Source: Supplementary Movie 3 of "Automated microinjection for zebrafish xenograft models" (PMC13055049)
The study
The authors build a robot that injects dyes, particles or cancer cells into zebrafish larvae, and test it in several laboratories. Larvae are mostly 2 days post-fertilization, anaesthetised in tricaine and laid at random on an agarose plate. A top camera with a 10x telecentric lens and a tunable liquid lens views the larva.

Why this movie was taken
It is part of the description of the robot's optics. The robot has two light sources: a dome light giving broad, high numerical aperture (NA) light, shown in a companion movie, and a coaxial source that sends parallel, low-NA light through the bottom lens. This movie shows one larva under low-NA light. It is a single colour view with no fluorescent marker described and blank margins at the sides. A green cross and a short blue line are overlaid; the paper does not explain them. The line, exact age, frame interval, scale and any focus changes are not stated for this movie.

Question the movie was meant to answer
What can be seen of the larva, on its surface and inside it, under this illumination?

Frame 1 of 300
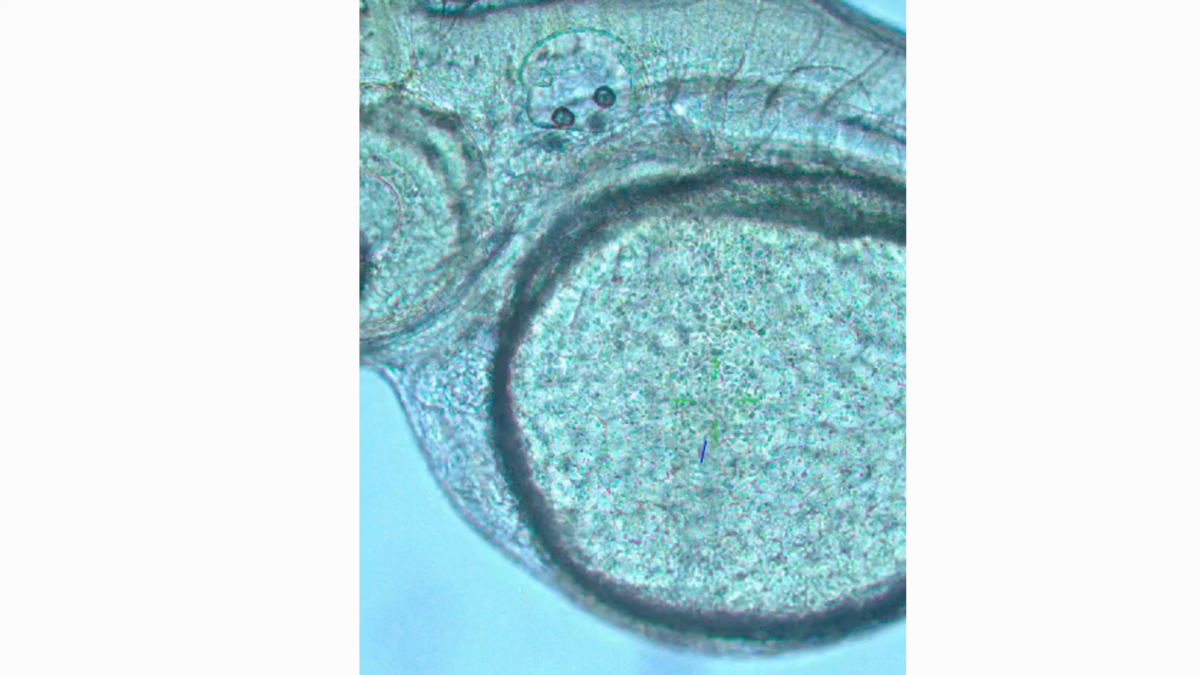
This is the front half of an anaesthetised zebrafish larva seen from the side, still living on its maternal yolk. The yolk cell fills much of the view, and its granular interior fits packed yolk globules. A thin syncytial layer around these normally breaks down their lipid and protein and exports the products to the blood. The broad dark rim is probably mostly parallel light refracted out of the lens by the curved yolk edge, not a pigmented layer.

Above the yolk, the otic vesicle holds two dense otoliths, the mineral masses that load sensory hair cells for balance and hearing. Behind it run the trunk tissues, with segment-like boundaries that are probably young muscle blocks. The eye, at the head end, shows its layered cup with little pigment, which could reflect age, strain or treatment.

Between head and yolk, the thin-walled bulge is the pericardial region, and the textured tissue inside is probably the heart. At about 2 days, the heart normally drives blood to the head and trunk, and much of it returns across the yolk. Tricaine blocks sodium channels and quiets body muscle, but at working doses usually spares the heartbeat. One frame cannot show beating or flow; the movie tests whether this light reveals them through the intact, transparent body.

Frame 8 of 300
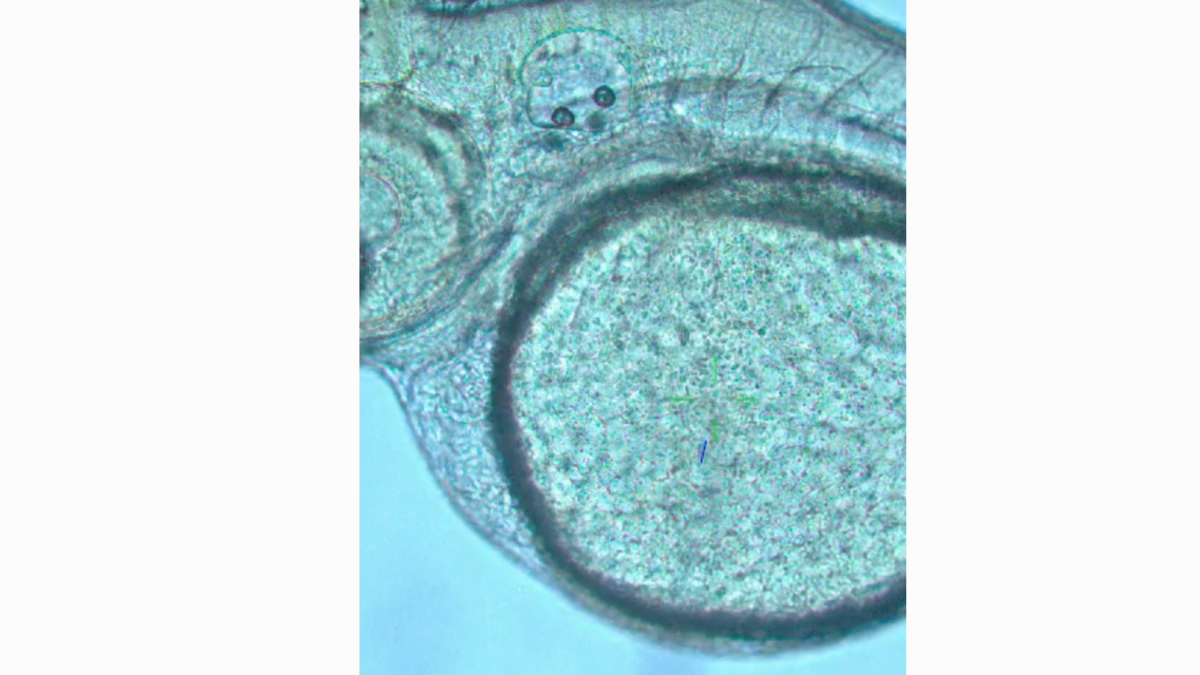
The heart is probably beating and moving blood: the tissue inside the pericardial region changes texture and tint while its thin outer wall, the yolk edge, the otoliths and the trunk stay in place. Frame 1 is a separate moment, because the whole view jumps at frame 2, so the beat is best read from there. The coarsely grained patch nearest the head deepens to a blood-like tint by frame 4 and pales again by frames 6–8, while the tissue below it stays pale. Haemoglobin-bearing cells filling and then leaving a chamber would do this, though overlapping chamber walls could also darken it. I cannot yet name the chamber.

Red cells are probably returning across the yolk as well. A band of small dark grains over the mid-yolk shifts ventrally, away from the trunk, with each new picture, while the yolk granules on either side hold still, as expected of a store consumed over days. This is the course of the common cardinal vein.

Motion confined to heart and blood fits tricaine's action: nerve-driven body movement is quiet, whereas the embryonic heart's own pacemaker keeps working (PMC4121177 reports little effect of usual doses on embryonic heart contraction).

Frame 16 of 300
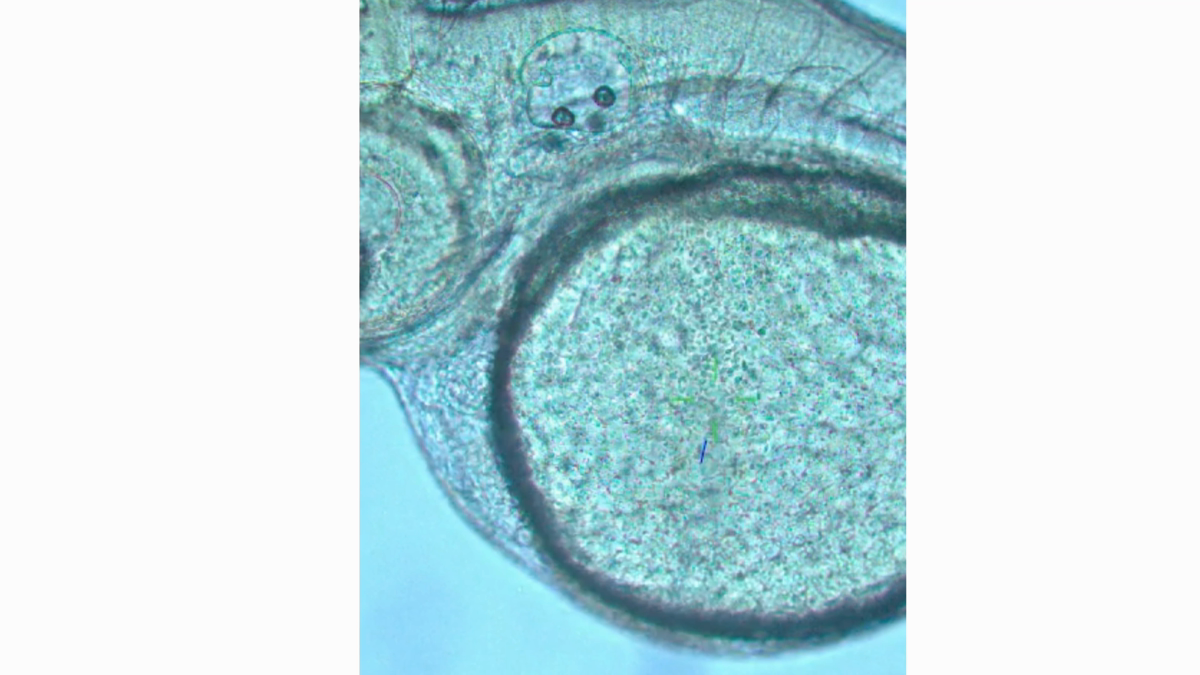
The heart has probably moved on through its cycle, with the patch nearest the head now emptier of blood. Its blood-like tint is at its weakest by about frames 10–13, and a sharp curved lower edge sets it off from smoother tissue below, where a faint tint begins to appear beside the yolk. At frame 16 the heart closely resembles frame 1, which was taken at another moment, so it does revisit the same shape. That favours rhythmic beating over a slow shift of the tissue, though no rate follows yet.

The curved boundary is probably a chamber wall. At this age the heart muscle is only about one or two cells thick, and each calcium-triggered contraction normally squeezes the blood inside before the wall relaxes and the chamber refills. Blood normally reaches the atrium across the yolk, so the lower region, next to the yolk and farther from the head, is the better candidate for the inflow side, but no valve is visible.

The grains over the mid-yolk keep moving ventrally, so venous return continues. The yolk, ear and trunk muscle hold still, so whole-body movement does not explain the change.

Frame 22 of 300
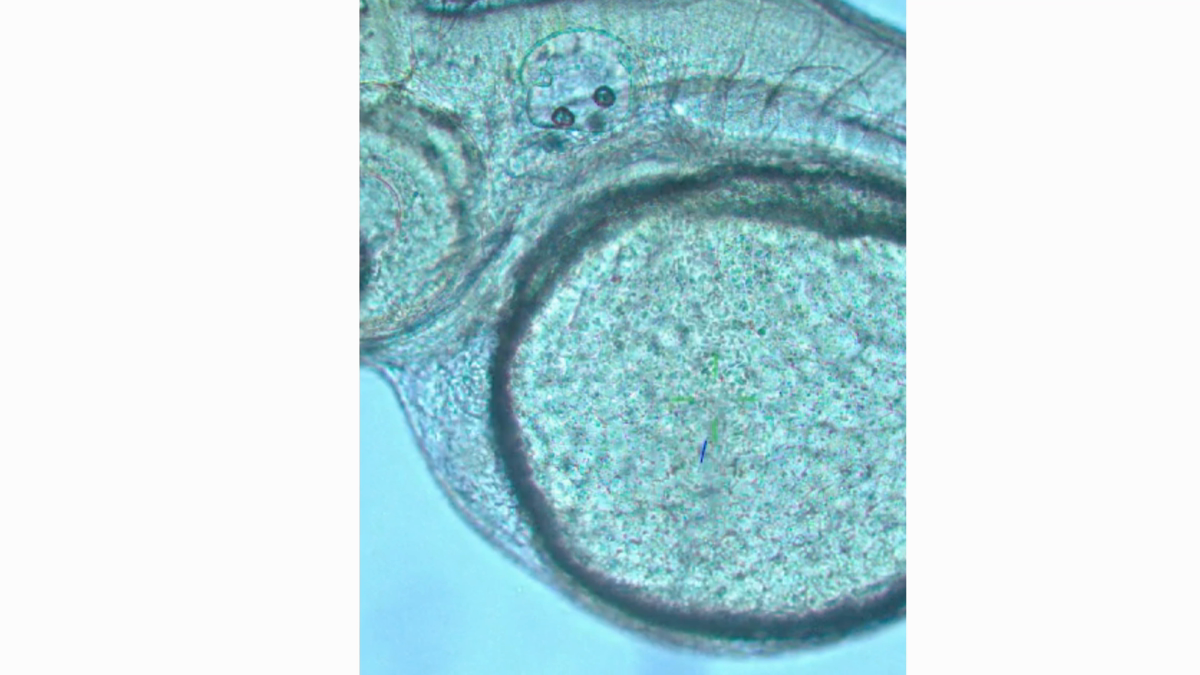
The lower part of the heart is probably filling with blood. A blood-like tint gathers in the lower pericardial tissue at frame 20 and strengthens by frame 22, while the patch nearest the head is pale. The patch keeps its curved lower edge until about frame 20, and that edge then breaks up as the tissue beneath it becomes more grainy. Opposite tint in the two regions is what two chambers filling at different times would show. A wall swinging through focus could break the edge in the same way, but would not so easily move the tint.

The streaming grains over the middle of the yolk are almost certainly red cells in the broad common cardinal vein, which at this age returns blood across the yolk surface to the heart. As a group they move ventrally by about one grain-width with each new picture, while nearby yolk marks stay put. A flow that keeps one direction between pictures is not what image noise would give. This returning blood would supply the filling of the lower, probably inflow, region.

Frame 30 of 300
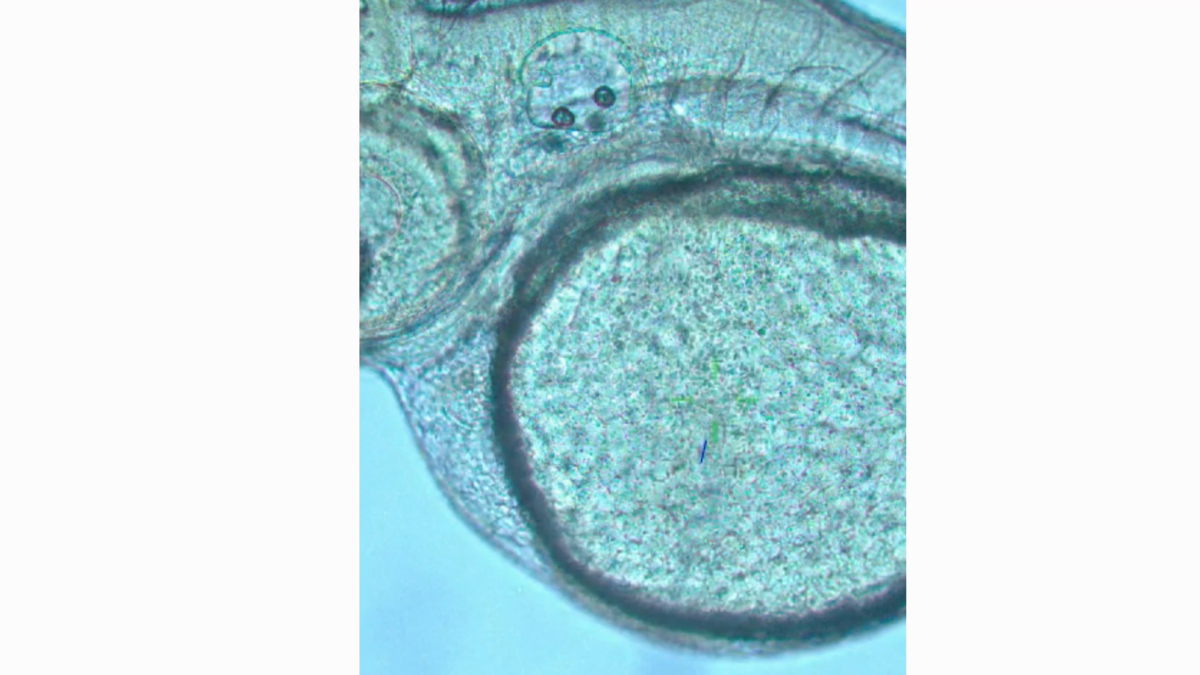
Blood probably passes from the lower part of the heart into the patch nearest the head. The blood-like tint sits in the lower tissue at frame 22, lies just beneath the patch by frames 24–27, and is inside the patch by frames 28–30, leaving the lower tissue pale. The tint moves one way only, toward the head. The lower region is therefore probably the atrium, or inflow side, and the patch the ventricle, with the atrium contracting and the relaxed ventricle filling. This order is known in the zebrafish heart, where the impulse is delayed at the canal between the chambers. Overlapping walls could still contribute to the tint, and no valve is resolved.

The heart at frames 28–30 again looks much as it did at frames 2–4, so one beat spans roughly 26 movie frames. Several neighbouring frames show the same picture, so each beat is sampled only about nine or ten times.

The grains over the mid-yolk continue ventrally at a similar step, so venous return goes on through this phase of the beat.

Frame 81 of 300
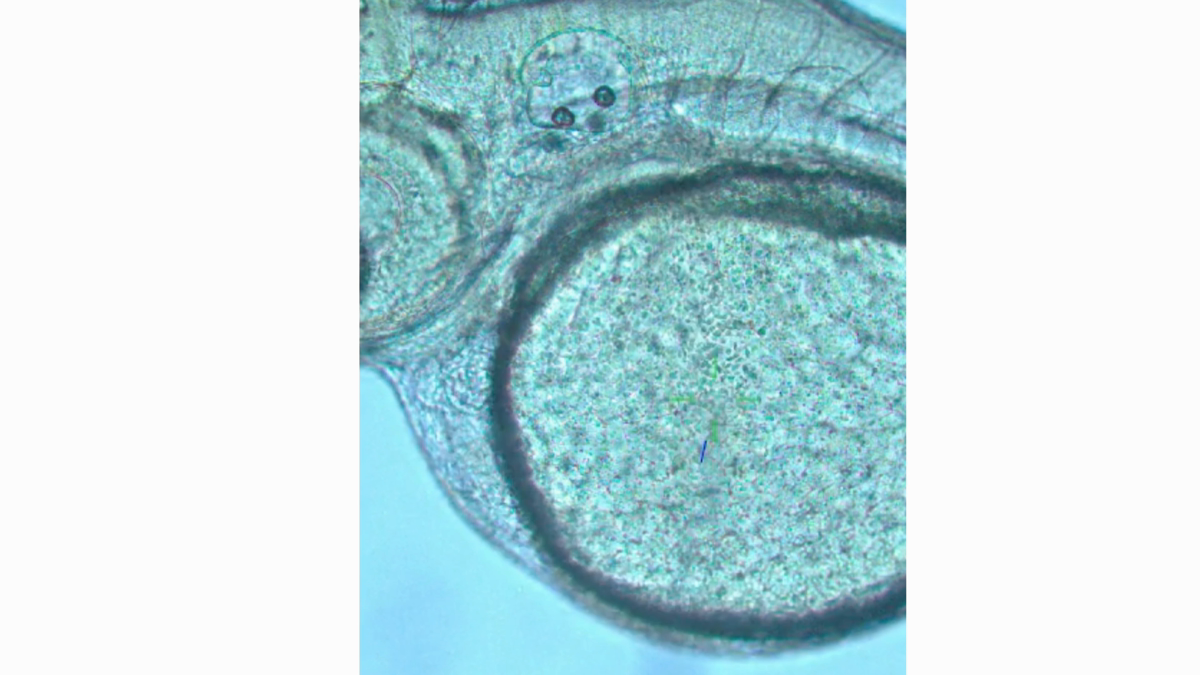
The heart probably completes its second beat. The patch nearest the head, still tinted with blood at frames 30–34, pales by about frame 38, as an emptying ventricle would. It is then sharply bounded with a paler rounded outline beside it, as around frames 13–20. The tint gathers in the lower tissue again by frame 47 and lies just beneath the patch at frame 49, as it did at frames 24–27. These phases follow the first beat by about 25–28 frames, so the rhythm looks regular over the two beats.

From frame 49 to 60 one picture is simply held, so this is not a pause of the heart. At frame 61 the whole view jumps and the pictures of frames 2–22 are shown again. By frame 81 the tint is back in the lower region, but this is a replay of the first beat and adds no new evidence about it.

Until the held picture, grains over the mid-yolk keep moving ventrally, so venous return is maintained through the second beat. The ear, trunk and yolk outline hold their positions, so body muscle stays quiet while the heart works.

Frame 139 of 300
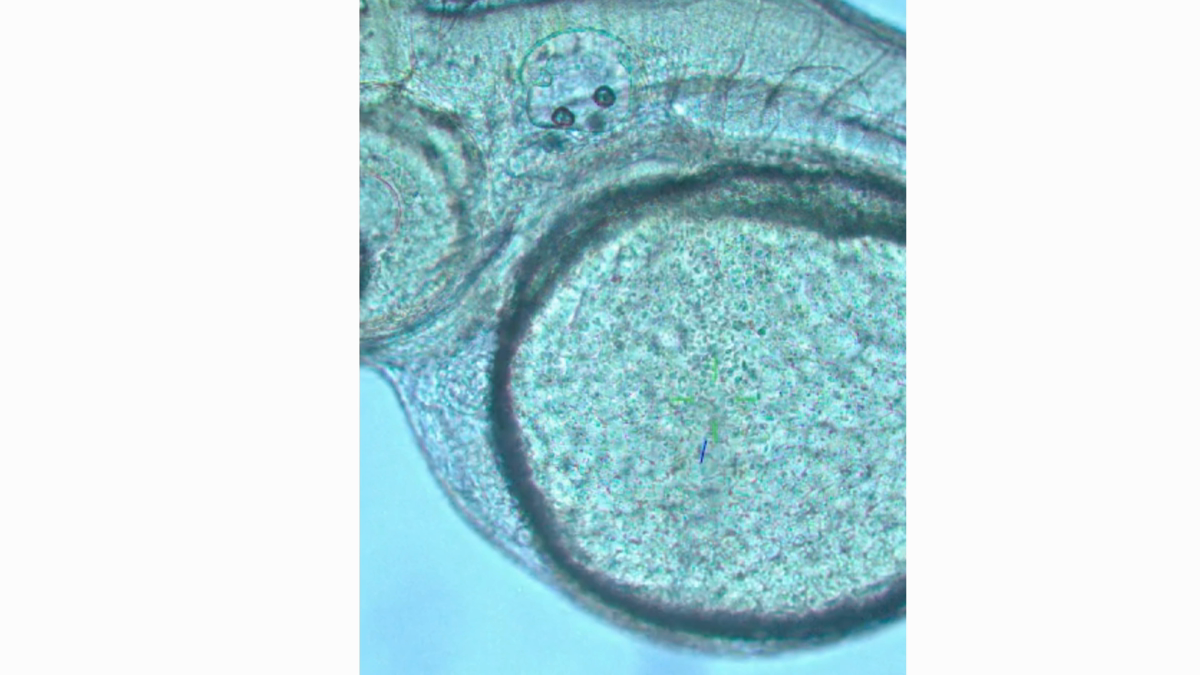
No new heart activity is recorded here, because this interval shows the same two beats again. Blood appears to pass from the lower region (frames 81–84) to just beneath the patch (85–88) and into the patch nearest the head (about 89–96), which then pales and is sharply bounded by about frames 101–106. The tint begins to gather below again by frame 109. These are the phases of the first showing, frames 20–47, in the same order.

The sharply grained arrangement of frames 111–120, with blood just below the patch, is one held picture and not a relaxed pause of the heart. The clip then restarts at frame 121, and by frame 139 the heart is at the phase of frames 16–19: the patch is pale with a clear curved edge and only a faint tint lies below, which fits an inflow chamber starting to fill.

The grains over the mid-yolk again stream ventrally past a pale round yolk mark that stays fixed. The ear, trunk and pericardial outline hold, but a repeated clip cannot show whether the larva's condition lasted.

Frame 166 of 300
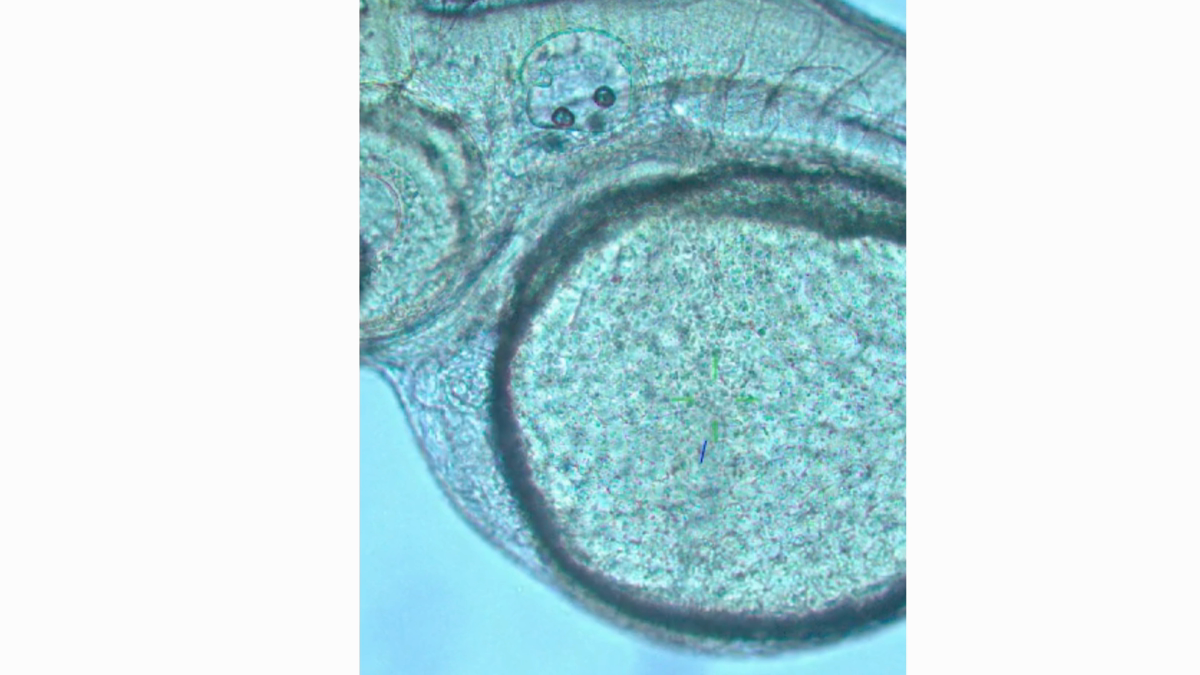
The heart passes through about one complete beat of the repeated clip, beginning and ending with the same arrangement: a pale, sharply bounded patch nearest the head. Between them, the blood-like tint fills the lower region at about frame 143, sits just beneath the patch at about frame 147, and is inside the patch at about frames 150–153. The patch has paled by about frame 158 and is bounded again by frame 166. This order fits atrial filling, transfer to the ventricle, and ejection, over the same 26 or so frames as before. The pictures are those of frames 17–46 shown again, so they confirm the reading but are not a further beat.

At frame 166 a paler rounded outline lies between the patch and the outer pericardial wall. It appears at this same phase in both recorded beats, so it is probably a real part of the heart, such as a fold of the thin wall or the edge of a chamber seen at another depth.

The mid-yolk grains continue their ventral course through the beat. The pericardial outline, ear and trunk hold steady, consistent with quiet body muscle and a heart that drives itself.

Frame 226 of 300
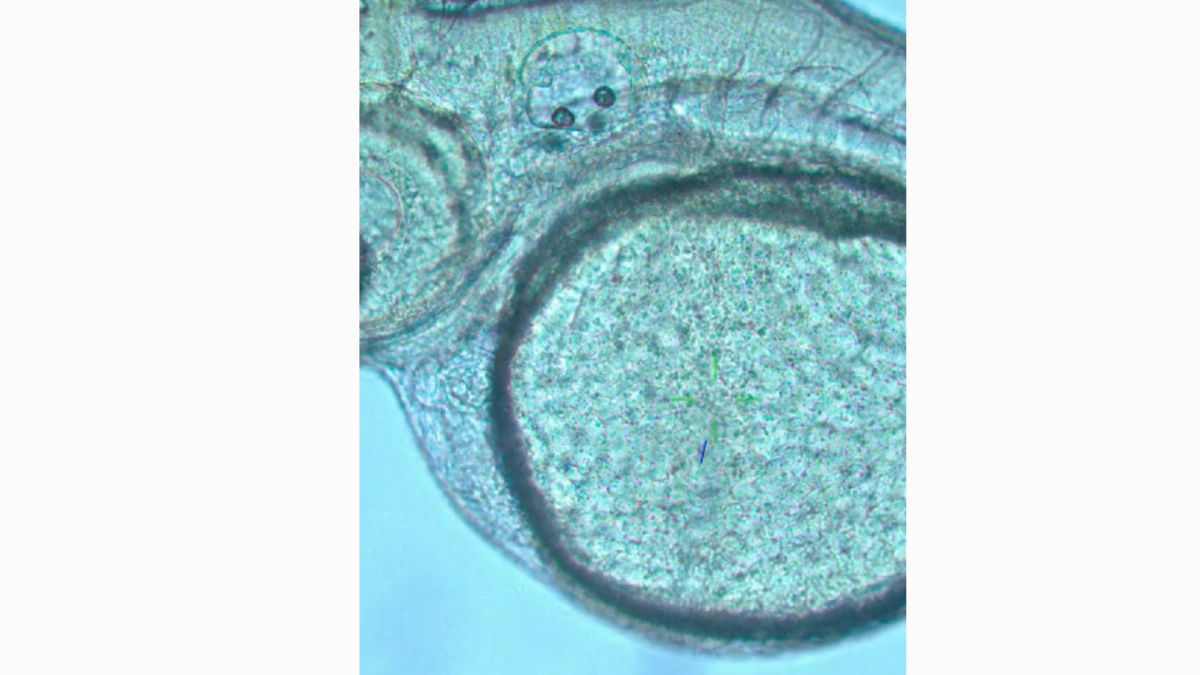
The heart ends this interval exactly as it began, because frame 226 is the same recorded picture as frame 166, one full showing of the clip later. The identical shape therefore says nothing about how faithfully a beating chamber returns to its form.

Within the showing, the picture held at about frames 170–179 has blood just beneath the patch nearest the head, and the clip restarts at frame 180. The patch carries a blood-like tint at about frames 184–185 and then pales. The tint collects in the lower region by about frames 200–203, lies just beneath the patch at 204–209, and is inside the patch at 210–213. This is again the order expected of blood passing from an inflow chamber, probably the atrium, into the ventricle. The patch then pales and stands sharply bounded to frame 226, as a ventricle would after ejecting its blood.

Dark grains over the mid-yolk stream ventrally as before whenever the picture advances and stop only when it is held, so venous return was not interrupted. The ear, trunk, yolk and pericardial outline stay put.

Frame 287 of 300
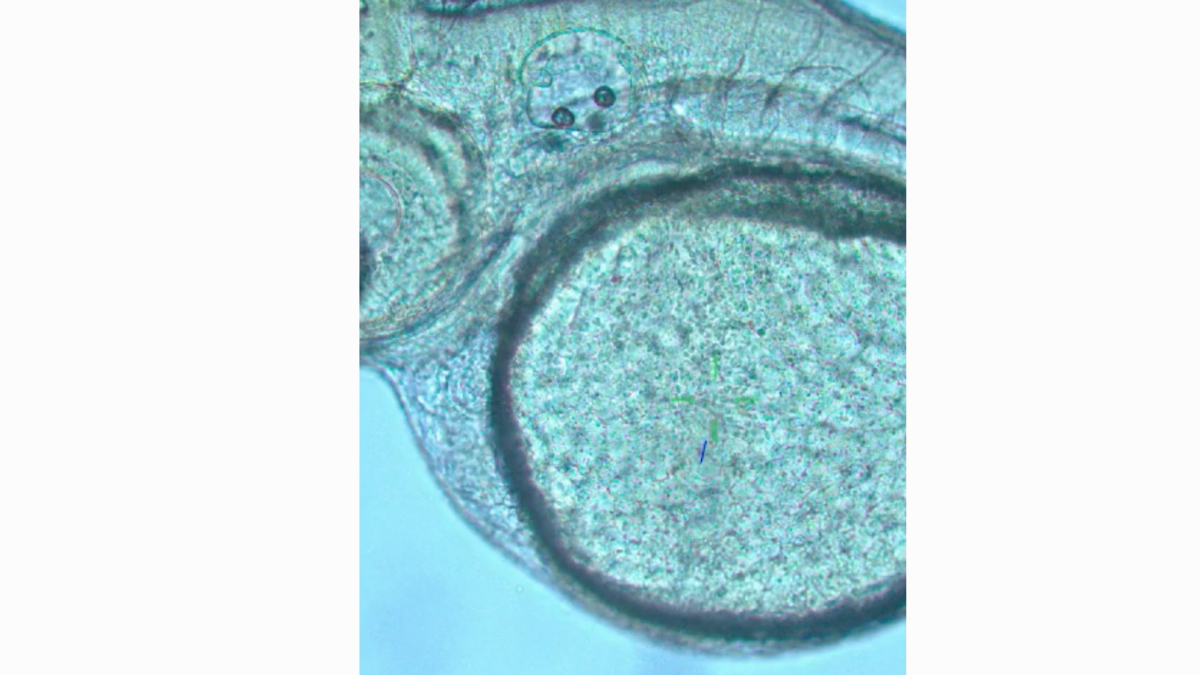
The heart shows the same two recorded beats once more, and no lasting change can be read. After a held picture at about frames 230–239 the clip restarts at frame 240. The patch nearest the head is tinted with blood at about frames 243–244 and pale by about 249–258. The tint is in the lower region at about 259–262, just beneath the patch at 263–266, and inside the patch at about 267–274. The patch is pale and sharply bounded again by about frame 280, with the paler outline beside it.

By frame 287 the curved edge has loosened and blood tint is gathering in the lower tissue. This is the phase that follows frame 226, so it reflects filling of the probable atrium and not decline. Movement of walls through the focal plane may help break up the edge. Because the recording repeats, it cannot tell us whether the rhythm stayed steady over a longer time.

The mid-yolk grains run ventrally while the picture advances, as red cells returning in the common cardinal vein would. The yolk, ear, trunk and pericardial outline hold still, so body muscle remains quiet during the recorded beats.

